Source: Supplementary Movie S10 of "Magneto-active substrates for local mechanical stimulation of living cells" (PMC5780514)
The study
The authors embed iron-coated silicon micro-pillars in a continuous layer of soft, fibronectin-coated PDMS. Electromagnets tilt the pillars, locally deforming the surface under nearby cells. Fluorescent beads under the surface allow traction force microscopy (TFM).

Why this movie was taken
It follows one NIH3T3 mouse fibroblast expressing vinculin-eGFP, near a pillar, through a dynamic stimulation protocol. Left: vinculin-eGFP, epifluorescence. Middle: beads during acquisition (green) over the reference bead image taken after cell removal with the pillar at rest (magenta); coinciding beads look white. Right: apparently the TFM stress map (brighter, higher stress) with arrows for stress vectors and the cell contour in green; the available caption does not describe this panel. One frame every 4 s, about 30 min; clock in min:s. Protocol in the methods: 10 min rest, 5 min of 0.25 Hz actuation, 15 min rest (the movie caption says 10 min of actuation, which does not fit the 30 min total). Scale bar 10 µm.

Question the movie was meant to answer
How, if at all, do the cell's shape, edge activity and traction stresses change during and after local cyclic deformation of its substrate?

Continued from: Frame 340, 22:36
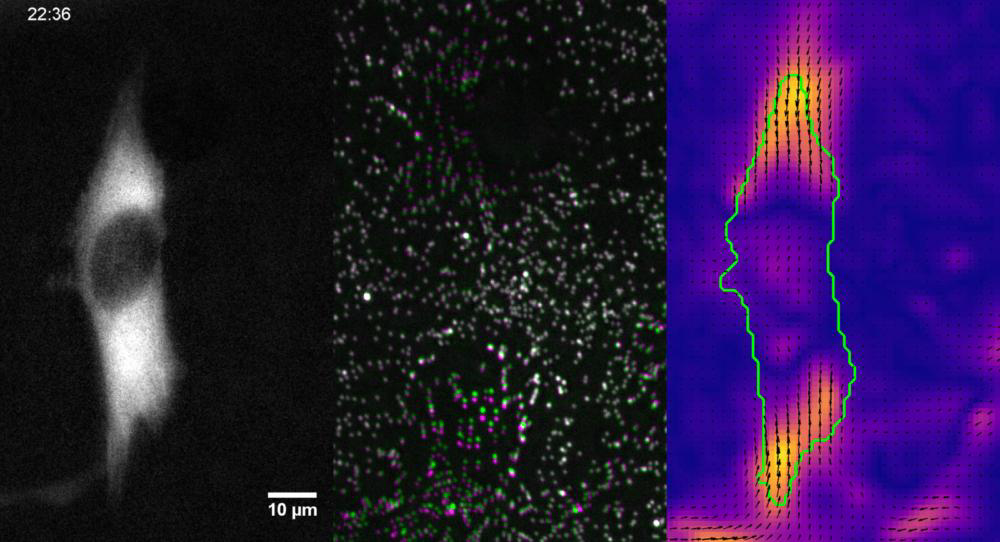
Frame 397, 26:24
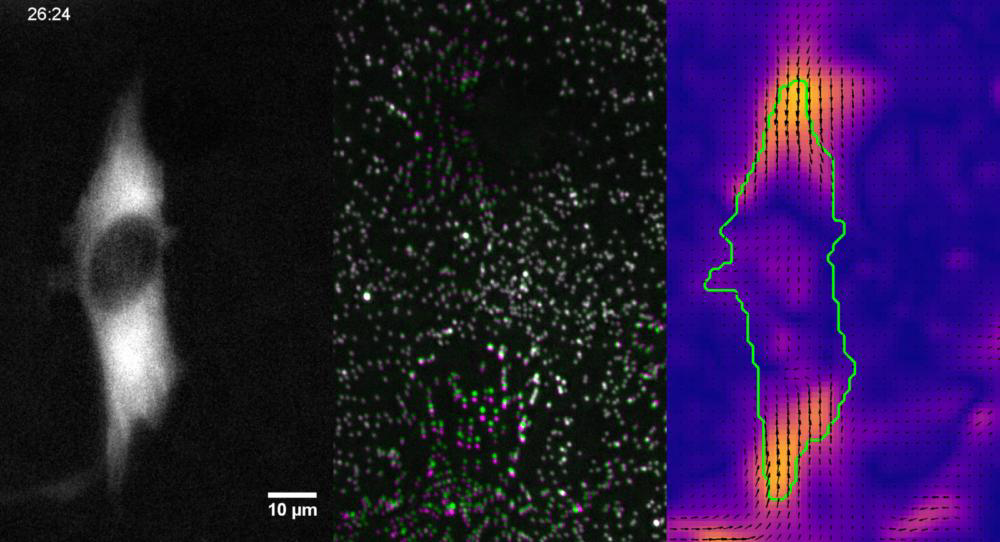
The fibroblast keeps sending out small flank processes at rest while its two ends draw in slightly and the upper one keeps losing peak stress. On the pillar-side flank beside the nucleus, a process about 2-3 µm long starts at about 24:00, is clear by 25:08 and persists. Local actin assembly is the likely driver. It carries no distinct traction, so it is probably weakly anchored. The older side process keeps its faint outer end almost fixed while its outline jumps in and out near the detection limit, so it is a thin, standing process rather than one that repeatedly retracts; the smaller spike above it also persists.

Both outlined ends recede by roughly 1 µm, and the thin strand beyond the upper tip shortens by several micrometres after 23:56. The highest upper-end stress continues the decline of the preceding minutes and now stays below its earlier level, while the lower end changes little. This probably reflects mild relaxation or adhesion turnover at the upper end rather than noise, though a slow trend that stimulation did not cause is equally possible. Opposing axial pulls persist, while the pillar-side lobe still flickers without matching edge changes. Activity on both flanks ten minutes after actuation may be a delayed response or ordinary edge turnover.

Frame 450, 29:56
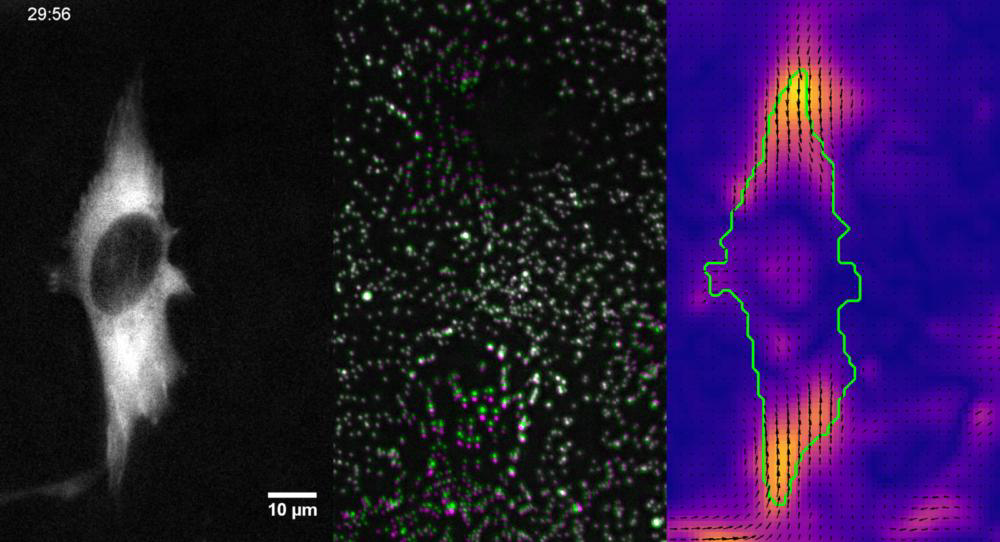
The fibroblast pushes out another side process while its main tension axis holds. On the pillar-side flank, just below the earlier small process, a faint bulge at about 27:24 becomes a rounded bump by 28:44 and a pointed process about 5-6 µm long by 29:56. It grows steadily after the eGFP image sharpens at 27:50-28:15, so it is real growth, and its bright signal suggests that cytoplasm fills it. Actin assembly probably drives the pointed extension, though pressure may have helped the rounded start. It carries no distinct traction yet.

The older process on the opposite flank shows small vinculin-rich spots at its tip as soon as focus returns, so they may have been there unseen. They fit the way its end held its place, and a weak stress spot appears beside it in the last half minute, so it may be starting to bear load.

The upper peak stress regains part of its height, but together with the refocusing, and the total upper-end stress does not rise. The outlined tips are farther out at 29:56. Axial contractility thus persists, with a modest loss at the upper end since actuation. Neither this nor the protrusions can be attributed to stretch from one cell without an unstimulated control.

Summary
This fibroblast behaves as a contractile spindle. Actomyosin, which is not imaged here, probably pulls on adhesions at both ends, giving opposing inward tractions from 00:00. During ten minutes of rest the upper traction kept creeping toward the cell body while the faint tip receded, so traction was being redistributed before any stimulus.

Tilting ran from 10:00 to 14:56 in every second frame. Each closely followed tilt carried the upper shoulder about 2 µm toward the pillar and made the nucleus lean. Each release restored the outline and axial pull within one 4 s frame, apart from a substrate offset of about 0.3 µm that decayed over some three minutes after 15:00. This indicates passive, largely elastic deformation with the end adhesions holding. The lower end kept pulling throughout.

During actuation the weak traction on the flank away from the pillar faded almost to background and a thin process grew from the upper tip (from 12:20). After it, a flank spike was clear by 15:16, a larger process grew from about 16:30, and the tip advanced. Pillar-side processes followed from about 24:00 and 27:24, the latter reaching 5-6 µm at 29:56.

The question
The movie answers this partly. Immediate effects are clear: tilt shears the upper end and turns the local stress diagonal (14:32), and release reverses both (14:28, 14:36). Stress near the pillar during tilt mixes magnetic loading with cell pull, so it cannot be read as cell contraction.

Afterwards there is no sustained reinforcement. The highest upper-end stress declines from about 16:36 to 27:00 and recovers only in part, with total upper-end stress down by roughly a tenth; the lower end changes little. In other vinculin-expressing mouse fibroblasts, traction also often failed to regain baseline after a single stretch (PMC6299284). Edge activity differs more clearly: the tip, which retracted at rest, advances from 12:20, and processes appear on both flanks. Whether stretch caused any of this is unresolved, because traction and the flank also changed at rest and this is one cell without an unstimulated control. The eGFP image was soft from late actuation until about 27:50, so vinculin cannot be compared across that time.

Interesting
The nucleus leans with each tilt, its upper part moving about 0.9 µm and its lower edge 0.2-0.4 µm (14:32), then recovers. Substrate strain evidently reaches it, perhaps through LINC complexes; the lean is clear, the route is not. Disrupting LINC with dominant-negative KASH while tracking nuclear and substrate strain would test this.

The first flank spikes (15:16, 16:30) arise where weak flank traction had just disappeared, and the older process shows vinculin-rich spots when focus returns. Losing minor adhesions might free that edge for Rac-driven protrusion. The sequence is clear, the cause uncertain, since the patch was already fading at rest. Unstimulated controls, a Rac sensor and Rac inhibition would help.

A neighbour's process, blunt and about 3 µm clear of the lower tail at 00:00, has closed that gap by about 08:00, before stimulation, and stays close to the end while thinning. Contact could influence this cell's tail tension. The approach is clear; contact and mechanical coupling are guesses. Membrane and cadherin labelling, then cutting the process during TFM, would test them.

